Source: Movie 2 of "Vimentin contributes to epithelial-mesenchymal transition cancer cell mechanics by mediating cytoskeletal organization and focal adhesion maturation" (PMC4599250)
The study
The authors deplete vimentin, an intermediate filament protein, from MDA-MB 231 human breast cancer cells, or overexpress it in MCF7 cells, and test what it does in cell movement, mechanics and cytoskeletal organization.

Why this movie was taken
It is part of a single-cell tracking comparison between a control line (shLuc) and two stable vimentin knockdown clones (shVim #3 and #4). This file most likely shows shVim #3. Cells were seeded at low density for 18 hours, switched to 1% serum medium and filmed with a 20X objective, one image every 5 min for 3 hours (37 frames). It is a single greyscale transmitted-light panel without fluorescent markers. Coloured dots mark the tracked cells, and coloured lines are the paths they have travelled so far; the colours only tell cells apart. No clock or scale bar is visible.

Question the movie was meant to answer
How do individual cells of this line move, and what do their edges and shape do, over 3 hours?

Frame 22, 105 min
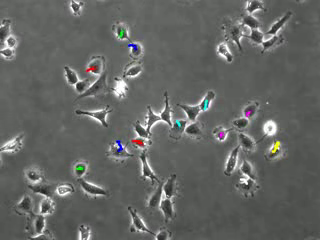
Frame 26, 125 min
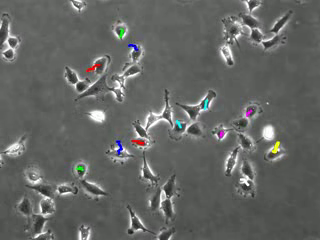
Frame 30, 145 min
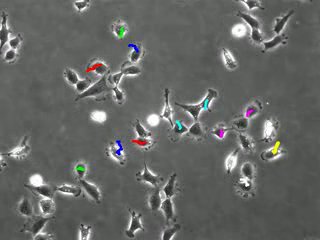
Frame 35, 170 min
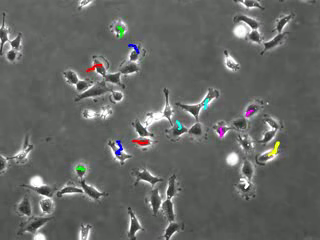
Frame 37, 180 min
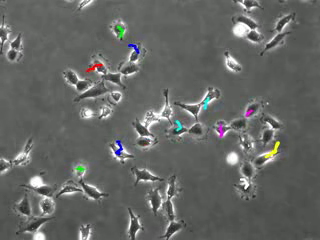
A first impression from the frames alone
Daughters reappear along the mother's old long axis, and the one on the two-cornered side respreads first with two arms. Seen: before rounding, the mother has one long arm at one end and two corners at the other (to 115 min). The ball elongates along that same axis at 145 min. The daughter on the two-cornered side then sprouts projections from 150 min, and at 155-165 min they point roughly toward the two former corners. The daughter on the single-arm side stays thick and bright through 180 min. Known: retraction fibres and residual integrin adhesions can orient the spindle and guide respreading. Inference: the mother's adhesion geometry may be passed on unequally, so the sister that inherits more anchor points spreads sooner. The summary noted unequal sisters but did not connect this to the mother's corner layout. If real, this shape memory works in a presumed vimentin-depleted cell, so it would not need a full vimentin network. This is one cell, and coincidence is possible.

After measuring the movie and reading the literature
Daughter cells respread toward their mother's old corners
In two three-cornered, vimentin-depleted cancer cells that rounded up and divided, the daughters' first arms reached four of the six old corners, but the idea that the daughter with two corners spreads first failed in the second cell.

Three limits come first. No complete control division was found, so vimentin's role is untested. No adhesion marker was filmed, so the cause is inferred. And the claim that the two-cornered daughter spreads first fits only 1 of 2 cells.

What is seen: an isolated three-cornered shVim #3 cell has a long left arm and two right corners until 115 min, is a ball by 140 min, elongates at 145 and furrows at 150 min. It divides along its old axis: -10.9 degrees before, -6.6 to -11.4 after. At 155 min the right daughter's arms end 1.1 and 2.7 px from the old corners; the left daughter points along the old arm but is 10.7 px short. Drift is 0.3 px or less. The match is brief: the lower arm is gone by 170-180 min, and overlap with the old footprint falls from 85% at 155 min to 52% at 180 min, with later masks touching a neighbour.

The other isolated three-cornered division, in the shVim #4 movie, starts its first arms at two of three old corners, within about 1 px, at 130-135 min; the third arm appears about 30 degrees off and stays 8.5 px short. Together, arms reached 4 of 6 corners in 2 cells. In this second cell the single-corner daughter sprouted first. In the first cell the lead was one 5 min frame, and the halo difference is clear only at 180 min and depends on threshold. The division axis matched the mother's outline in 2 of 5 measured cells; the other three were about 27-36 degrees off, two with touching neighbours and one with a nearly round outline. An outline correlation did not independently confirm the second cell.

The likeliest explanation (about 70%) is attachment-site memory through retraction fibres. The main rival is ruffling at the daughters' poles: a symmetric pair of arms would match the first cell within 15 degrees in 37% of draws.

The source paper uses the movie for migration and does not mention this division; Figure 3 shows smaller, fewer focal adhesions in the clones. The nearest paper I opened, PMC7614879, already shows daughters reoccupying the mother's footprint and sisters respreading unequally under Ras. PMC10920918 shows integrin scaffolds reused on respreading. What remains new is only the setting, in two cells without a control.

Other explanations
1. Generic ruffling at the daughters' poles, no memory (about 25% as the whole explanation). For: a symmetric pair of arms matches A's corners within 15 deg in 37% of draws; B and main D ruffle on many sides. Against: J's arms are not symmetric about its pole yet start at two old corners within about 1 px.

2. Neighbour attraction: A's right daughter shifts up toward neighbours after 160 min. Plausible for the late drift (about 50%), not for the lower arm at 150-160 min.

3. Sister difference from Ras signalling or tilted division (about 45% for that part; chance one-frame variation about 45%). MDA-MB-231 is KRAS-mutant (established knowledge, untested here); Ras-V12 gives asymmetric respreading (area ratio 2 or more) in 37% of MCF10A divisions. A's difference is mild and mostly halo brightness.

4. Imaging artefact (under 5%): low drift, unique frames. The halo saturates and Movie 3 has a background gradient, so thickness is poorly measured.

5. Vimentin-specific effect: cannot be judged without control divisions.

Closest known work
Nearest: PMC7614879 (opened), Ganguli 2023. Control MCF10A daughters respread into the mother's footprint, with retraction fibres as memory; Ras-V12 breaks fibres, weakens the match and makes sisters respread unequally. Same: footprint memory, unequal sisters. Left as new: only the setting (two vimentin-depleted MDA-MB-231 cells); no link between corner number and sister timing in the passages read, and not supported here.

PMC10920918 (opened): alphaV-beta5 integrin scaffolds under mitotic retraction fibres become focal adhesions as daughters respread (C2C12). Same proposed mechanism; no sister timing in the passages read.

PMC4910015 (opened): adhesion geometry and edge retraction set the spindle axis (HeLa). Not about respreading.

PMC7619237 (opened): interphase shape sets division symmetry when rounding is incomplete; here A rounded fully.

PMC6744490 (opened): vimentin at the mitotic cortex; no respreading memory in the passages read.

PMC7521479 (abstract only): rounded cells orient division along their interphase axis.

Mali et al., cited by PMC7614879: searched for, not found, not read.

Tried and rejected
Tests needed but not possible here: control shLuc divisions (none complete found), blinded tip scoring over many divisions, an adhesion marker.

Radial outline correlation: for A zero lag ranked 4th of 72 at 150 min, 2nd at 155 min, then fell to 9th-14th at 160-180 min with best lag about -110 to -125 deg. For J, best lag was -120 to -125 deg in 7 of 8 frames and 0 only at 180 min, so it does not independently confirm J. B, C and G masks merged with neighbours and are discarded.

Halo counts in J: raw counts suggest the two-cornered daughter thins faster; background subtraction removes this. G: two-cornered side brighter at 160 min (99/87), less bright at 165-180 min (52/67 at 180); both ends touch neighbours, not counted.

Main H and I still round at the end; control candidate near (116,18) is two cells meeting. Movie 3 L was round at frame 1 and K did not clearly divide.

